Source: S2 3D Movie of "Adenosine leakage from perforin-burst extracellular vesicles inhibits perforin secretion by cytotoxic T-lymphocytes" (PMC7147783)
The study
The authors collect extracellular vesicles (EVs) from the human breast cancer line MDA-MB-231-luc-D3H2LN, image them with perforin, the pore-forming protein of cytotoxic T-cells, profile their metabolites, and test their effect on cytotoxic T-cells.

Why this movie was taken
It is part of the high-speed atomic force microscopy (AFM) of EVs exposed to perforin. These EVs come from vehicle-treated cells (0.1% BSA, no IFN-γ). They lie on mica in PBS at about 21°C; CaCl2 was injected, then perforin. There is no fluorescent marker: the AFM height map is redrawn as a 3D surface in ImageJ, and both elevation and grey level come from the 8-bit height image. Single panel, cropped from a larger scan. X axis 135 pixels = 337.5 nm; Y axis 111 pixels = 277.5 nm; Z axis 255 = 50 nm. The movie starts 440 s after perforin was added. The matching 2D movie was taken at 1 frame per second and plays at 10 fps; this one is listed only as 10 fps, so its real frame interval is probably, but not certainly, 1 s. No clock is printed.

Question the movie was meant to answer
Does the shape or height of EVs on the surface change in the presence of perforin, and if so, how and when?

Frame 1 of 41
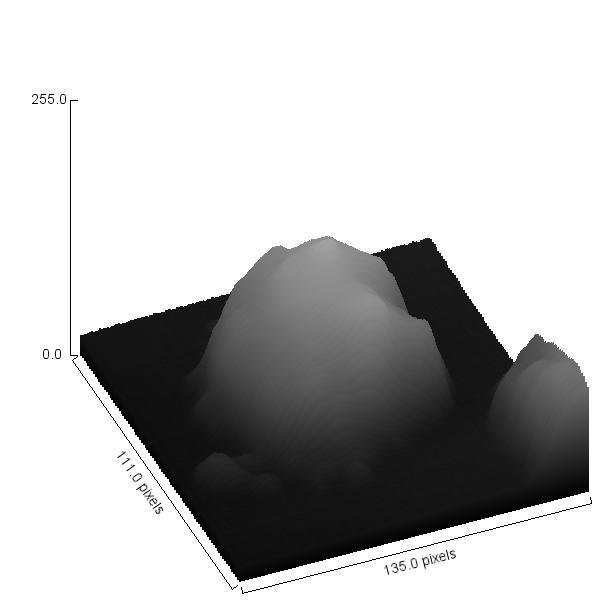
The large mound is probably a single extracellular vesicle from a breast cancer cell, a membrane-bound packet of cytosol-derived cargo, although its lobed top and shoulder could also mean a few vesicles clustered together. Adhesion to the mica has probably flattened it: it is roughly 200 nm across, but its grey level suggests it stands only 25-30 nm high. A second, lower vesicle is cut off by the crop edge, and the small bumps at the large one's foot could be tiny vesicles, membrane fragments or adsorbed protein.

Perforin normally leaves cytotoxic T-cell granules, binds target membranes through its calcium-dependent C2 domain, and assembles into arcs and rings that insert as pores, some 10-20 nm wide. The injected calcium should permit that binding here. The experiment asks whether perforin makes a vesicle leak, sag or rupture, or whether its membrane resists, as some tumour-cell membranes do.

By 440 s of exposure, the large vesicle still holds a full, continuous dome, with no obvious hole or collapse. Either perforin has not yet breached it or any damage has not lowered it much; without a pre-perforin image, earlier shrinkage cannot be excluded. Rings this small would be hard to resolve on its curved surface.

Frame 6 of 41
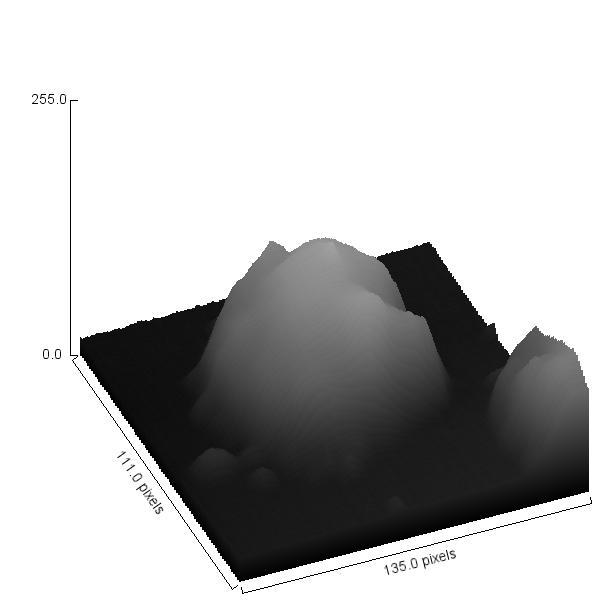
The large vesicle keeps its volume and dome over these five frames, probably about 5 s, so its membrane shows no sign of collapsing under perforin. Its summit stays at nearly the same height, and its shoulder persists without a visible pit or a spreading sag. One lobe at its far side looks sharper, but the small bumps at its foot have shifted slightly the same way, so drift against the crop edge could explain this better than local membrane deformation.

The neighbouring vesicle also remains raised; its slightly higher cut face is not good evidence of swelling. Low material appears beside its base in the later frames, and a tiny bump shows on the mica in front of the large vesicle. These could be perforin clusters, loosely attached fragments or small vesicles moving into view, but height alone cannot identify them. With both vesicles intact, nothing yet suggests they were shed by rupture. Small pores or slow leakage remain possible.

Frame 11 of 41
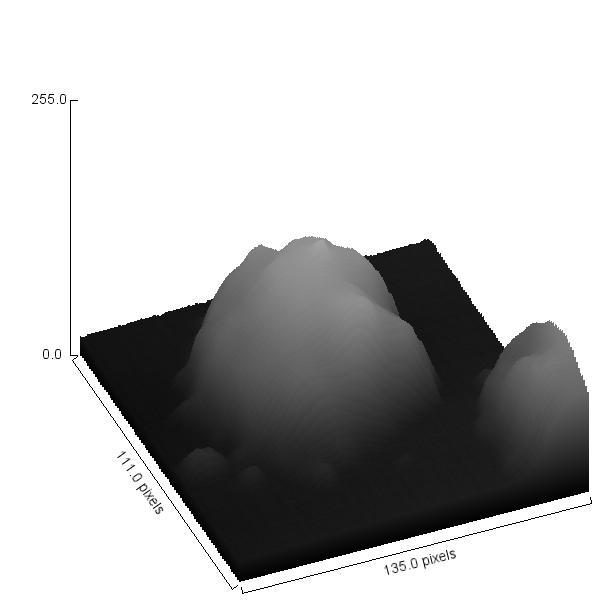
Both vesicles stay inflated over this further interval of roughly 5 s, so perforin is still not causing a collapse that height can reveal. The large vesicle keeps its summit height and broad dome. Its far lobe, sharp at frame 6, is blunt again, which argues against a growing membrane protrusion. The shoulder looks less ledge-like in the last two frames, but its outline also varied earlier; this could be slight membrane relaxation or simply how the tip traced a soft, steep flank.

The neighbouring vesicle appears broader and rounder, but it, the large vesicle and the small bumps all shift the same way. Drift is probably bringing more of it into the crop, so this is not evidence of swelling.

The two main bumps at the large vesicle's foot persist, suggesting firm attachment to mica. The fainter particles nearby change between scans, probably because they are loosely bound, and their identity remains unknown.

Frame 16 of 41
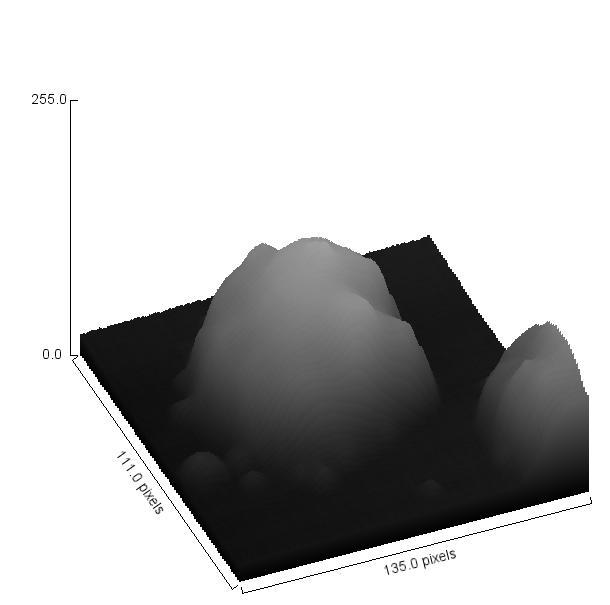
Both vesicles still resist collapse: the large one keeps its summit height and full dome, so any perforin bound to it has caused no loss of volume that height can show. Its shoulder ledge is distinct again in several of these scans, which weakens my earlier suggestion that the membrane was relaxing there. The neighbour's top sharpens and then blunts again within a few scans. Its front lobe now stands out more clearly from the part behind, but this could reflect drift or tip tracing as easily as a change in the membrane.

The clearest movement is on the mica. A small particle between the vesicles travels away from the large one by roughly 30-40 nm, while the bumps at that vesicle's foot shift much less, so drift alone cannot explain it. It is probably loosely adsorbed and diffusing, or being nudged by the tip. It could be a perforin cluster, a membrane fragment or a tiny vesicle. No visible budding or rupture links it to either vesicle.

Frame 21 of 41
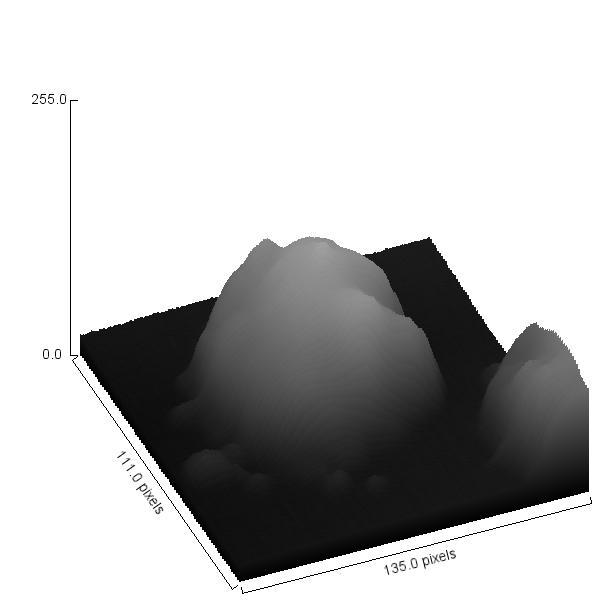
Perforin still has not deflated either vesicle. The large one keeps its full dome and summit height through another five frames, and its shoulder persists, so its membrane is holding its shape at this resolution. Its far lobe looks sharper again, as it did at frame 6, which fits scan-to-scan variation better than a growing protrusion. The neighbour's crest changes outline without falling, and its lower front slope looks slightly narrower in the last scan, too briefly to call shrinkage.

The small material on the mica remains the mobile part. The particle between the vesicles fades and is lost within about three scans, and a similar bump then appears roughly 50 nm away, near the large vesicle's foot. It may have desorbed and landed again, or this may be a different particle. The larger foot bump now looks lower and less round, with a smaller bump behind it. If that lasts, it would weaken my view that this bump is firmly attached; tip disturbance is equally possible.

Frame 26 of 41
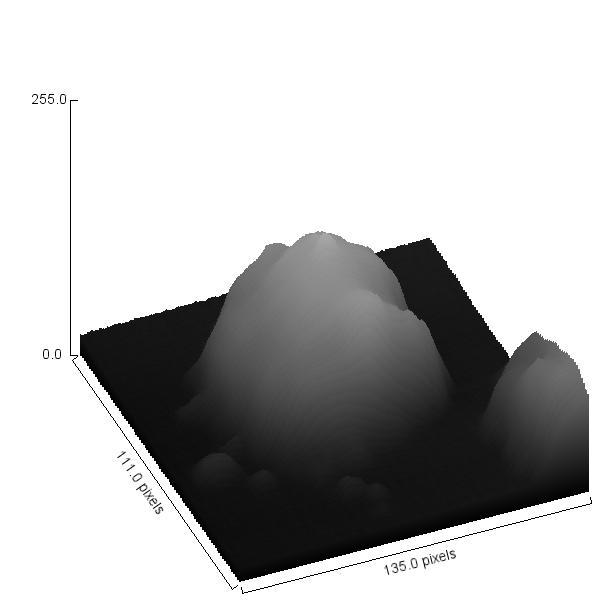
Perforin still causes no collapse that height can show. The large vesicle keeps its dome, shoulder and summit, with only a marginally more peaked top, which is no larger than its earlier scan-to-scan variation. Its far lobe blunts once more. The neighbour's exposed crest looks slightly lower in the last two scans, but both vesicles have shifted toward that crop edge, so part of the neighbour has probably moved out of view rather than lost contents.

The larger foot bump is round again, so its flattening at frame 21 was probably transient tip tracing, and firm attachment to the mica remains the better reading. In front of the large vesicle, loose material keeps rearranging: one bump becomes streaky, then low and elongated, and two small bumps end almost touching after starting roughly 40 nm apart. Weakly bound particles moving during a scan, or being dragged by the tip, would do this. The contact could be chance, and nothing identifies it as perforin assembly. The low material behind the neighbour's base is also lost from view.

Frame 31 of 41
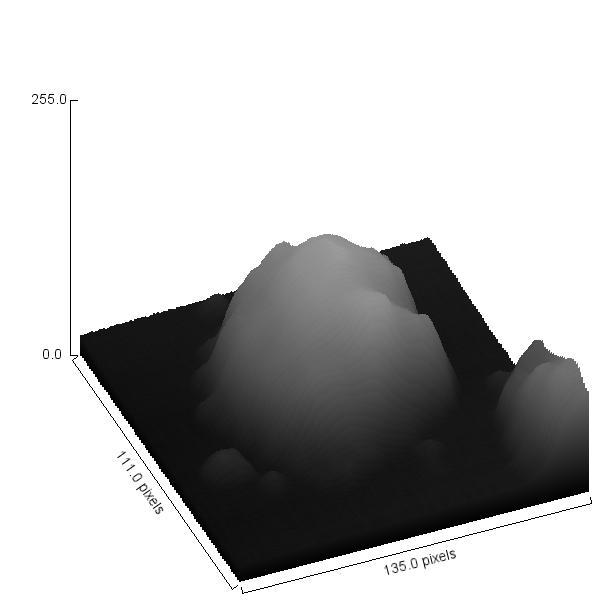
Perforin still has not deflated the large vesicle, whose membrane keeps a full dome and nearly the same summit height. Its shoulder smooths out, sharpens, smooths and sharpens again within five scans, so this probably reflects how the tip traces the flank rather than progressive sagging. The neighbouring vesicle's visible part narrows and its exposed crest drops slightly, but the study's wider scan of the same field shows it keeping its full area and a height of about 23-24 nm while it drifts toward the crop edge, so it is not leaking visibly.

The two small bumps that nearly touched do not form a lasting pair: they separate again within a scan and sink to low material. A bump then appears roughly 60 nm away, toward the neighbour, fades and returns. This favours chance contact between loosely bound particles over stable assembly, though their identity cannot be followed. The foot bumps persist. A particle also arrives on previously bare mica behind the large vesicle, shifting along its far foot between scans. It has landed there, or worked loose from under the vesicle, rather than drifted in, but nothing shows whether it is perforin or a fragment. The low material behind the neighbour may simply be drifting into view.

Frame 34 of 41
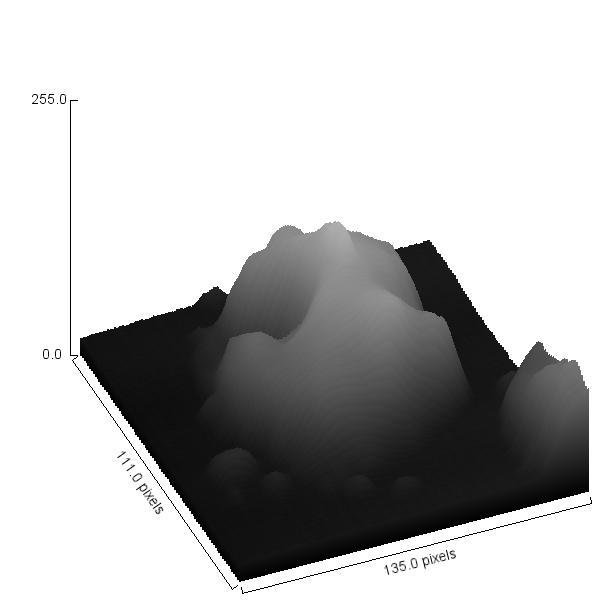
The large vesicle suddenly opens on its far flank, on the side away from the neighbour: the first marked shape change in this movie. A shallow notch forms in that flank in the preceding scan, then within about 1 s it becomes a hooked hollow roughly 60 nm long, far wider than one perforin pore. Its deepest part already lies only about 4 nm above the mica, so the dome there has gone almost completely. Perforin pores clustered there could have weakened the membrane, but a tip-induced tear or rupture of one member of a vesicle cluster would look similar.

The vesicle has not drained. The summit, far lobe and shoulder remain, the summit stands 1-2 nm higher, and the height summed over the whole vesicle does not fall, so the missing material has probably been pushed or folded into the rest of the body rather than released. The neighbour and foot bumps barely change, arguing against a scan-wide artefact. The particle that recently arrived behind the vesicle lies within about 70 nm of the breach, but that closeness could be chance. Two small bumps become clearer in front; similar particles came and went before, so they need not be debris. My earlier reading of resistance now looks more like delay, if the hollow persists.

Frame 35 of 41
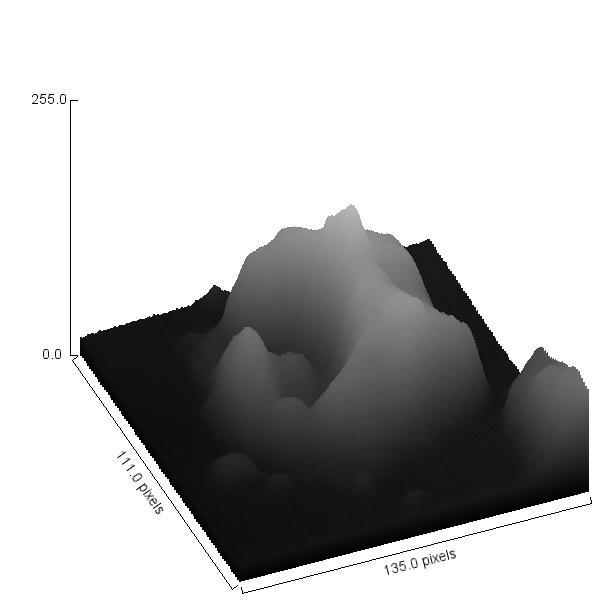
The large vesicle's collapse continues rather than healing: the hollow persists into a second scan and its low area roughly triples, so a single mistraced scan is unlikely. The opening has swept from the far flank toward the vesicle's middle, like a tear whose edge is retreating. The wall on the hollow's near side has dropped, leaving a narrow remnant peak at the outer foot and low lumps between it and the main body. These could be folded membrane, retained cargo or smaller members of a vesicle cluster exposed by the loss.

The rest of the vesicle does not sag. Its summit becomes sharper, rises by only about 1 nm and shifts roughly 10 nm away from the hollow, while the flank toward the neighbour spreads by a similar distance, more than the 2-3 nm drift of the neighbour. The surviving membrane is probably reshaping or recoiling from the breach, carrying material that way, rather than draining evenly. Clustered perforin pores could have started this, but the tip could equally be tearing or dragging weakened membrane. The two bumps in front become fainter again, so they give no support for lasting debris release, and the neighbour stays raised.

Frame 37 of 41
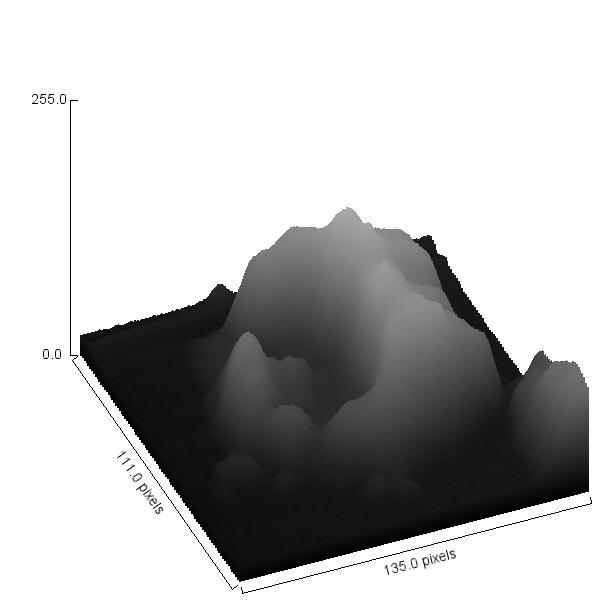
The breach in the large vesicle keeps opening over these two scans, about 2 s, more gradually than it first appeared. The hollow widens and its near rim drops by about 3 nm, leaving a notch that nearly reaches the mica. The remnant peak and low lumps stay in place but separate more clearly from the main body, so they are probably adherent material: smaller vesicles, or membrane and cargo left behind.

The wall facing the hollow begins to form a second crest, perhaps a membrane edge folding back, and the opposite flank spreads about another 10 nm toward the neighbour, more than the foot bumps shift. The summit flattens, then rounds, so its sharpness at frame 35 was probably scan variation.

A fluid-filled sac with so large an opening should slump throughout, yet the summed height of the vesicle and its remnants has risen slightly since the breach. Because the opening advances step by step across one continuous body, a peeling or tearing vesicle whose membrane and dense cargo are heaped to one side fits better than a cluster that simply lost one member. The tip may be doing the heaping, or perforin may have weakened the membrane first; the neighbour stays raised.

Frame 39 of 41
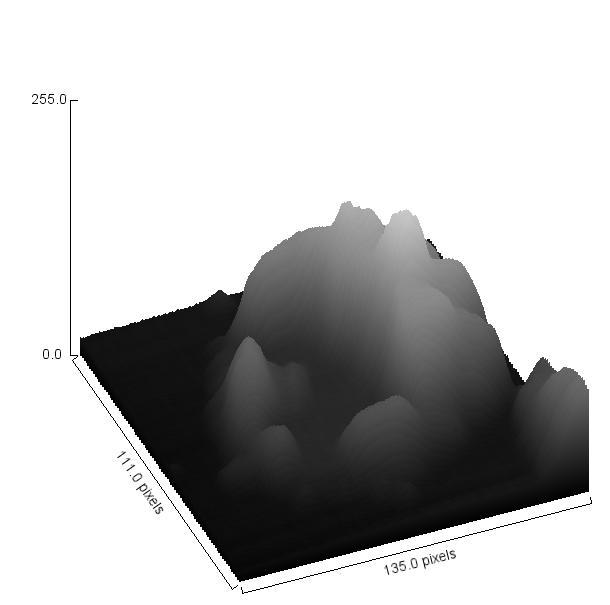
The large vesicle is now coming apart as well as caving in. The front wall of its breach separates from the main body and drops into a rounded mound about 13 nm high, while the hollow broadens behind it. The hollow's floor is now a broad, level sheet about 4 nm above the bare mica, close to the thickness of one supported lipid bilayer in AFM work elsewhere (about 4.6 nm; PMC3588056). It is therefore probably the vesicle's lower membrane, still stuck to the mica, though height alone cannot prove this.

The surviving body rears up instead of draining. The crest facing the hollow turns jagged in one scan, probably a loose edge moving under the tip, then becomes a smoother second summit several nanometres above the original one. The flank toward the neighbour spreads only a few nanometres more. Meanwhile the whole footprint has grown by roughly 40% since the breach began, reaching the small foot bumps, which fade or merge into it. Retracting, folding membrane and displaced cargo could build the crest, and the summed height still shows no loss of material.

The outer remnant peak and one front lump persist. Clustered perforin pores could have weakened the membrane, yet tip dragging fits equally well; the neighbour remains raised.

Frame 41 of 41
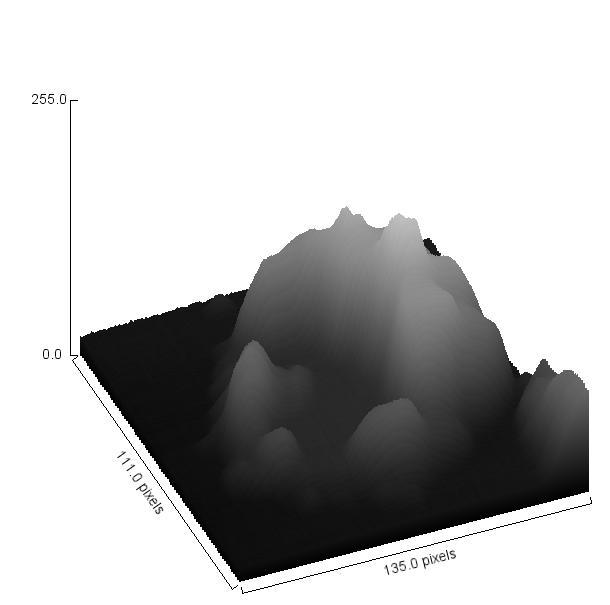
The large vesicle's collapse slows over these last two scans, leaving a partly opened body that neither closes nor drains. The hollow keeps its width and low floor, and the detached mound, remnant peak and small lumps all persist, so they are probably membrane or cargo held to the mica rather than passing scan errors. The newer crest settles by about 3 nm and the dip between the two crests clears slightly, so folded membrane or cargo may be relaxing there. The flank toward the neighbour moves no more than the drift, so its spread has probably paused. The small particle behind the vesicle is the one that arrived before the breach, hovering at the crop edge, so it is not evidence of released contents.

The vesicle thus held its shape for about 33 scans, then opened on one side near 473 s after perforin. That delay could fit gradual pore accumulation or cumulative tip damage. The neighbour, still raised, shows that any such effect was not uniform. In the study's separate scan of vehicle vesicles given calcium without perforin, none broke in about 280 s, although the tallest sank by about a third. That argues for perforin's involvement, but the control was shorter than the delay here and scanned a field four times larger, so the tip passed each vesicle less densely. Tip damage is still not excluded.

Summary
Breast cancer cell vesicles are membrane-bound packets. In calcium, perforin can bind such membranes and assemble into pores, which could leak or weaken them. The matching flat movie, taken at 1 scan per second, shows the same events frame for frame, so times here use 1 s per scan.

From about 440 to 472 s after perforin addition (frames 1-33), the large vesicle, or tight vesicle cluster, kept its dome and a height near 26 nm, apart from a notch forming in its far flank at the end. Small unidentified particles moved across the mica around it. Near 473 s (frame 34) that flank opened. By about 478 s (frame 39) the opening had swept across the vesicle, baring a level floor about 4 nm above the mica, and a front mound had separated. The surviving body did not drain: it spread toward the neighbour and raised a second crest, while the footprint grew by roughly 40%. Change slowed by about 480 s (frame 41). The neighbour stayed raised, at 23-24 nm; drift explains its apparent narrowing.

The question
Partly answered. A vesicle's shape and height do change in the presence of perforin: the large one is stable through frames 1-32, notches at frame 33, opens at frame 34, and widens and splits through frames 35-41. Height falls to about 4 nm in the hollow, while the new crest ends several nanometres above the original summit. Height summed over the vesicle does not fall, and rises by roughly 10%, so this is opening and heaping of material, not deflation.

The movie alone cannot show that perforin caused this: no pores are resolved, changes before 440 s are unseen, and tip damage could look the same. Other recordings from the study help. Vehicle vesicles in calcium without perforin did not break in about 280 s, though the tallest sank by about a third, so slow flattening needs no perforin. In the longer recording of this field, the neighbour also opened, near 620 s, exposing a similarly low floor. This supports perforin-linked rupture after a variable delay, but the control was shorter and scanned less densely, so it does not exclude the tip.

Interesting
1. The surviving body rises while its flank is lost, without a fall in summed height (frames 34-41). Retracting membrane and dense cargo could be heaped to one side by recoil or by the tip. I am confident of the rise, less so of exact volume, since the tip broadens shapes. Changing the scan direction and force would separate recoil from dragging; cryo-electron microscopy could show whether the lumen is dense.

2. The hollow ends on a broad, level floor about 4 nm high, close to a supported bilayer's thickness (PMC3588056), with lumps beside it. The floor is probably the lower membrane left on the mica; the lumps could be membrane, cargo or smaller vesicles. I am fairly sure of the floor's height, unsure of its identity. Membrane dye with a cargo label, in AFM combined with fluorescence, could test this.

3. Two adjacent vesicles break about 147 s apart. Perforin binding, lipid packing or tension may differ between them, or tip damage may accumulate at different rates; AFM peak forces can damage vesicles (PMC7396484). An IFN-γ vesicle in another recording sank before opening about 440 s after perforin, so opening can follow different routes. With few vesicles, confidence is low. Active perforin, inactive perforin and calcium alone should be compared at matched scan size, force and duration.

